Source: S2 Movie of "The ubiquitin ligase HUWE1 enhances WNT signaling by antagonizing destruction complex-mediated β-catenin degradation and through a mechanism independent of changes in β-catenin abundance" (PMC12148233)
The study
The authors use HAP1-7TGP cells, a near-haploid human cell line carrying a fluorescent WNT reporter, and knock out genes by CRISPR/Cas9 to ask how HUWE1 acts in WNT/β-catenin signalling, mostly in cells that already lack the kinase CSNK1A1.

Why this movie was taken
It belongs to a control assay of cell growth. The cells lack both CSNK1A1 and HUWE1; a companion movie (S1) shows cells lacking CSNK1A1 only. Cells were seeded at 300,000 per well in 6-well plates and imaged in phase mode, without any fluorescent marker, in an Incucyte live-cell imager at 37 °C and 5% CO2. Single panel. The caption gives frames at 0, 12, 24, 48, 72 and 96 h after seeding, so the intervals are uneven; the file has 7 frames, only about 4 of them distinct, and no clock or scale bar is visible in the two frames seen, so the exact time of each frame is unsure. Cell number was counted by the Incucyte software and normalised to the 24 h count.

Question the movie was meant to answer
How does the number of cells lacking both CSNK1A1 and HUWE1 change over four days after seeding, for comparison with cells lacking CSNK1A1 only?

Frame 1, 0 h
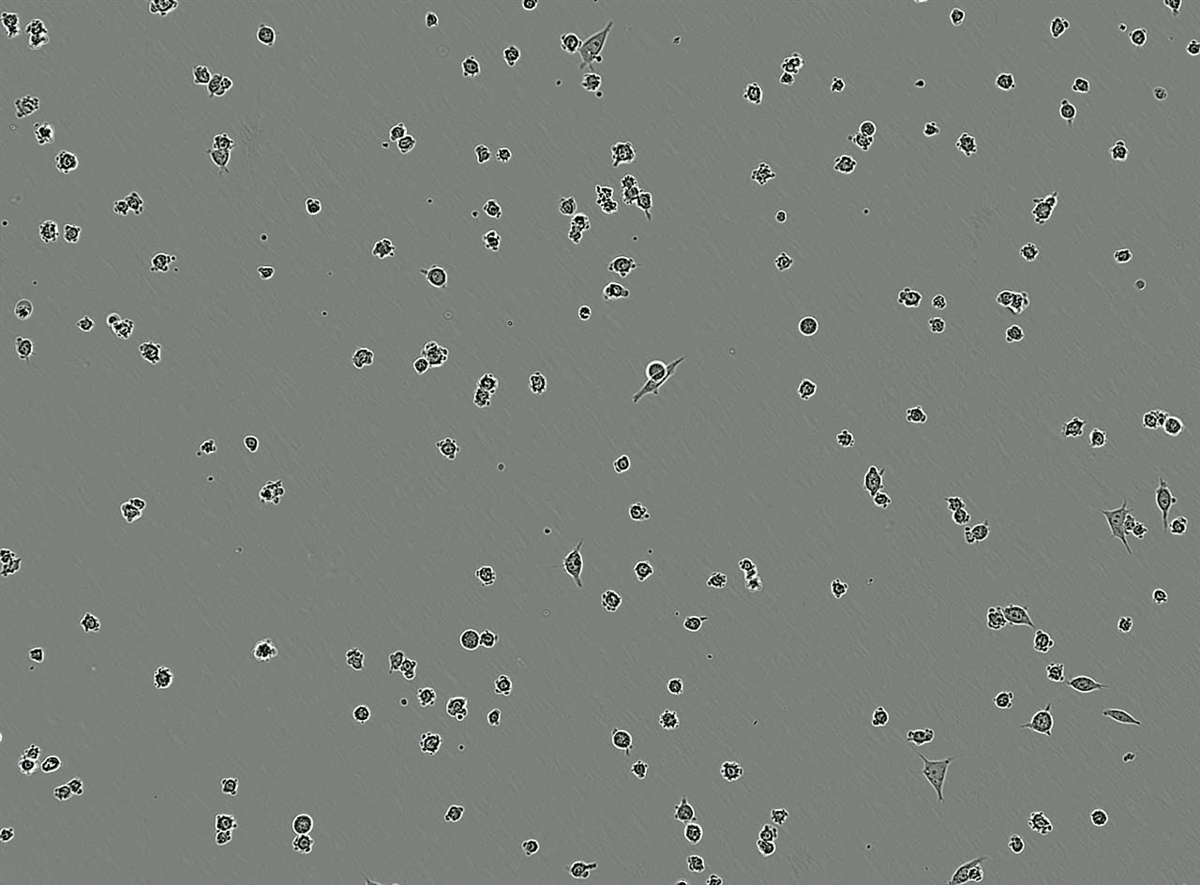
These are human HAP1 cells, near-haploid and adherent, that must attach and spread before they can multiply across the dish. Normally the kinase CSNK1A1 (CK1α) phosphorylates β-catenin at serine 45, priming it for GSK3 and then for ubiquitination and destruction; without it, β-catenin accumulates and WNT target genes stay on without ligand. These cells also lack HUWE1, a large HECT-type ubiquitin ligase with many substrates, including regulators of growth and survival. The movie asks whether the double mutant still multiplies normally, because slow growth could complicate interpretation of its WNT phenotype. The WNT reporter is not imaged here, so signalling cannot be read.

The population is now sparse and just settling after being dispersed for plating. Most cells are still round, thick enough to give a bright phase halo, and stand alone or in clumps of two to four. Many carry knobbly surface blebs, probably the contractile cortex pushing out membrane before adhesions form; dying cells also bleb, so only later spreading will separate the two. A minority have already flattened into spindles or triangles with tapered processes, showing that attachment has begun. The few large, smooth spheres could be mitotic or simply unattached.

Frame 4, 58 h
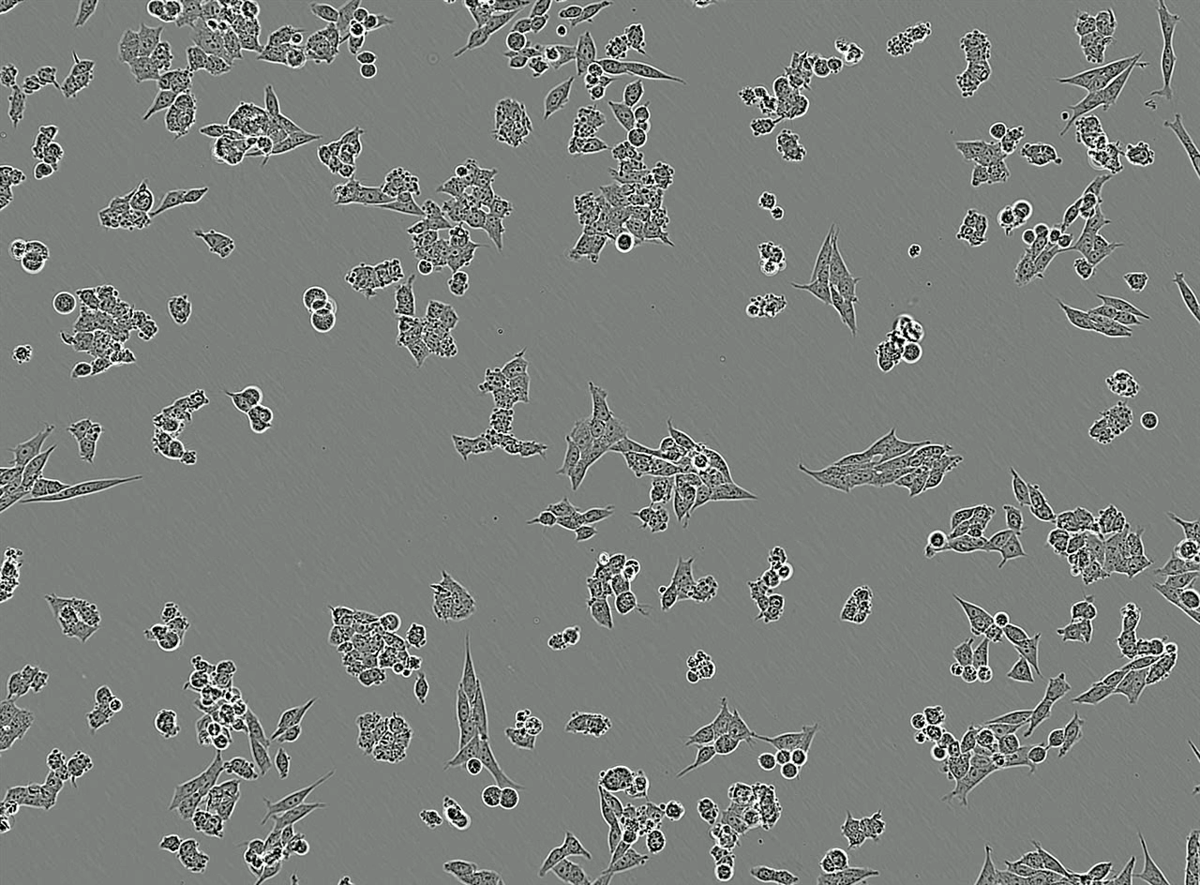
The double-mutant cells have attached, spread and multiplied, so losing CSNK1A1 and HUWE1 together does not stop the cell cycle. The file holds six different images, matching the six listed times in order, so this is most likely the 48 h image rather than 58 h. In the two images between, probably 12 and 24 h, many cells first flatten into spindles and triangles and singles give way to pairs and clumps of three to six. Number rises only about 1.4- to 1.8-fold in that first day, as expected while cells recover from plating, then doubles in the next. The total is up about threefold, roughly one and a half doublings.

Islands now hold several to more than a dozen cells. Pairs and short chains of similar cells suggest that daughters stay beside their mothers, held by cell-cell adhesion, although merging also contributes. Smooth, bright, round cells on or beside islands, some in equal pairs, are probably in or just past mitosis, though some could be loosely attached or dying. Wide bare areas remain, so space is not yet limiting.

The early blebbing was evidently not mass death, but knobbly outlines persist in many established islands, so blebbing before adhesion is not the whole explanation; incomplete spreading or stress may contribute.

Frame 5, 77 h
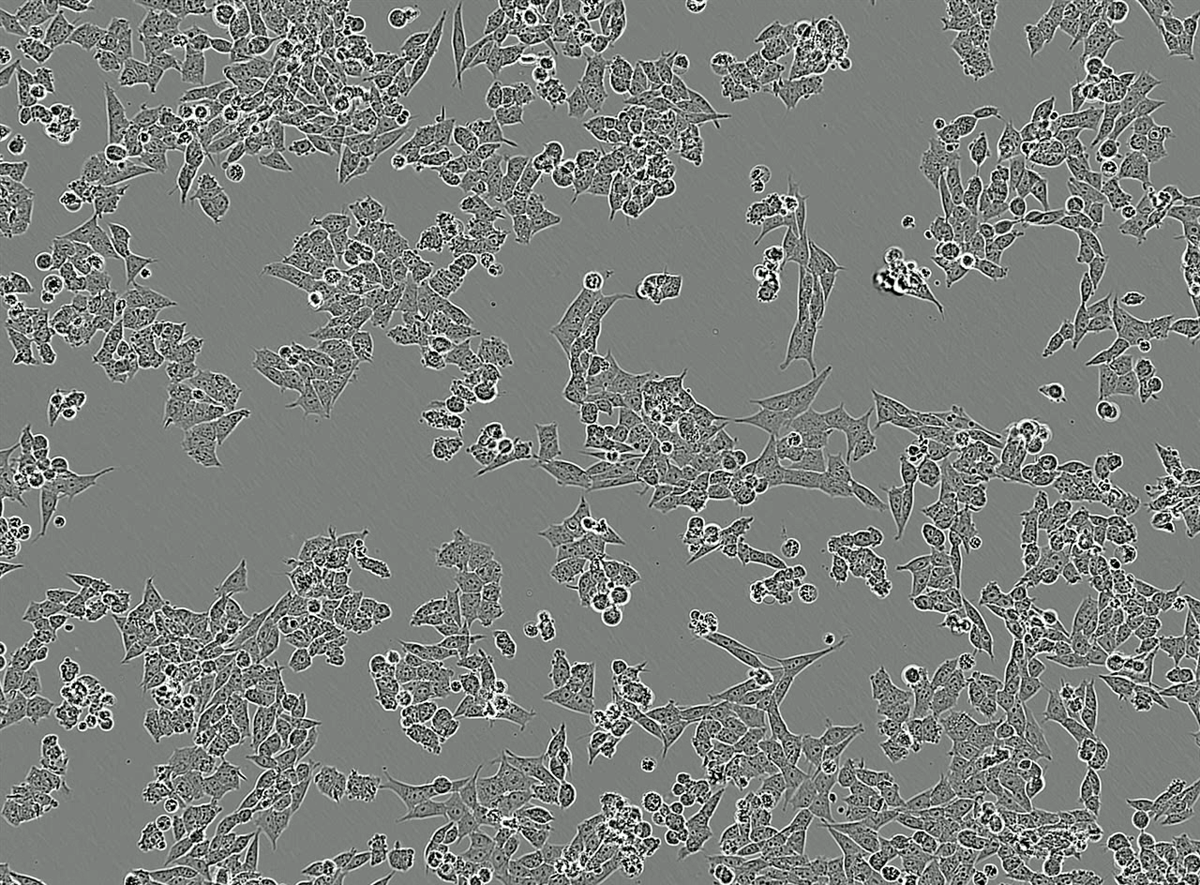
The double-mutant population is still expanding, with cell number roughly doubling, so loss of both proteins has not led to arrest or net death by this stage. The cells do this mainly by enlarging and joining existing islands: groups that were separate now form branched, continuous sheets, with wide bare areas still between them. Covered area doubles along with number, from about 29% to 58% of the field, so the sheets probably grow mostly by adding cells, with flattening in some places offset by packing in others. Migration probably helps islands meet, but their shapes have changed too much to follow individual cells.

This is most likely the 72 h image, the fifth of six listed times, which would make this a doubling in about a day, the same pace as in the preceding day.

More cells now lie flat and polygonal against neighbours, with nuclei and nucleoli visible, suggesting that adhesion to the dish and to each other has improved. Knobbly clusters persist but make up a smaller share, which favours slow or incomplete spreading over widespread lethal damage. Smooth round cells remain scattered through islands, some probably mitotic, and a few dark, compact clumps may be dying. Crowding is local, so contact has not visibly stopped growth.

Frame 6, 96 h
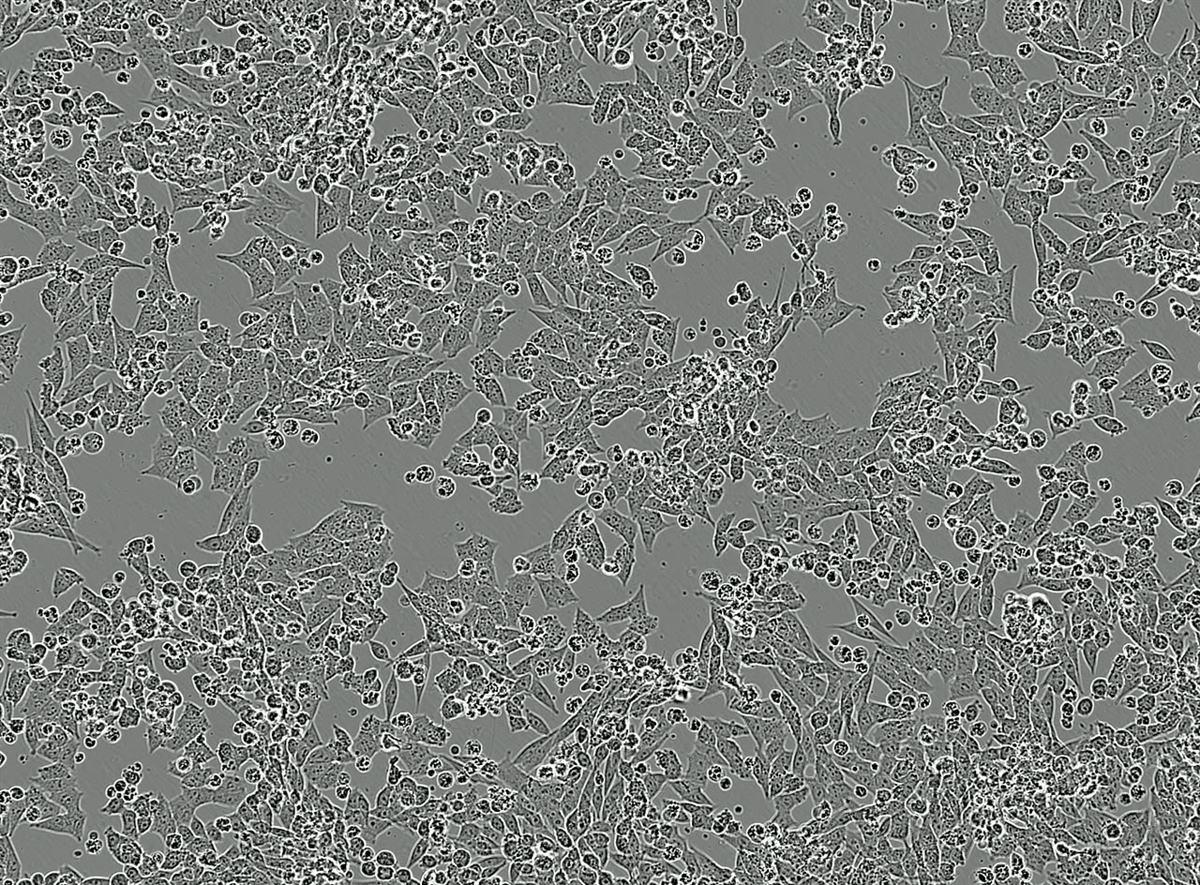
The double-mutant population is still growing on balance and now approaches confluence: its islands have merged into a broad network that covers about 85% of the field around shrinking bare patches. Cell number is up at least 1.6- to 1.8-fold, slightly less than in the previous day, but piled cells hide one another, so a true slowing cannot be claimed. In the former clearing between islands, flat, polygonal cells with clear nuclei now form nearly continuous sheets, probably through local division plus spreading and migration from the margins. In the densest islands, cells pile up rather than remaining a single layer, so contact has not stopped accumulation there. Automated counts could miss overlapping cells.

Loss is probably rising too. Rounded cells are roughly twice as numerous, many small, with coarse, granular interiors, and small fragments lie in the gaps. Some large, smooth ones may be mitotic, but the granular ones look more like dying or detaching cells, perhaps stressed by crowding or depleted medium. The companion movie of cells lacking CSNK1A1 only shows the same piling and at least as many rounded cells at this time, so losing HUWE1 is not needed for either.

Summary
These HAP1 cells lack CSNK1A1, the kinase that primes β-catenin for destruction, and HUWE1, a ubiquitin ligase with many substrates. Loss of CSNK1A1 alone turns WNT target genes on without ligand, but in an earlier study of this cell line removing HUWE1 as well cut reporter and target-gene activity by 80–90% while lowering soluble β-catenin only 20–32% (PMC5257257). The movie cannot show signalling; it follows whether the population attaches, divides and survives.

The file holds six different images and a repeat of the last, in order with the six listed times, so the frames labelled 58 h and 77 h are most likely 48 h and 72 h. At 0 h the cells were sparse, mostly round and blebbing. Over the first day they spread and formed pairs and small clumps, with only a 1.4- to 1.8-fold rise in number. By 48 h number had doubled again and islands had formed; by 72 h it had doubled once more and islands were joining. By 96 h it was up another 1.6- to 1.8-fold at least: sheets covered about 85% of the field, the densest islands piled up, and small, round, granular cells suggested rising loss.

Overall growth in this field was about ten- to twelvefold, roughly three and a half doublings, with a doubling about once a day from 24 to 72 h.

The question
The number of double-mutant cells rises throughout. Relative to the 24 h image it is about 2-fold at 48 h, 4-fold at 72 h and 7-fold at 96 h. The last value is the least reliable, because piled cells hide one another and rounded cells may be dying.

The same count on the companion movie of cells lacking CSNK1A1 only gives about 1.9-, 3.8- and 6-fold. So in these two fields losing HUWE1 causes no visible growth defect. The 96 h difference is small and uncertain, since the single-mutant cells pile up more and are easier to undercount. One field per genotype cannot exclude a modest effect in either direction; replicate wells are needed. Both movies show net growth, not division and death separately.

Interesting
1. The cells pile up while bare dish remains nearby (72 and 96 h). The CSNK1A1-only cells do this too, and more: at 96 h they cover about 71% of their field against 85% here, with a similar cell count. Cell-cell adhesion may outcompete spreading, and cells lacking HUWE1 as well may spread more. The coverage difference is clear in these fields, its cause speculative: clones can differ, and diploid HAP1 cells are flatter and gain confluence faster than haploid ones (PMC7673356). Ploidy checks, several independent clones, E-cadherin blocking and HUWE1 re-expression would test it.

2. Compact, knobbly islands coexist with flat, spindle-edged ones (24 to 72 h). This could reflect heritable differences between founders, including the spontaneous diploidisation known in HAP1, or simply different adhesion or stress. I am fairly sure of the variation, unsure of its origin; it also appears without HUWE1 loss. Continuous lineage tracking, DNA-content sorting and different dish coatings would separate these.

3. Small, round, granular cells become common late (96 h). They may be dying from crowding or depleted medium. HUWE1 promotes destruction of the survival protein MCL1 after DNA damage (PMC4482080), so its loss might even protect cells, but rounded cells are at least as common in the CSNK1A1-only movie, so HUWE1 loss is not required. I am moderately confident that many are dying. Caspase 3/7 dye, phospho-histone H3 staining and medium renewal would test this.

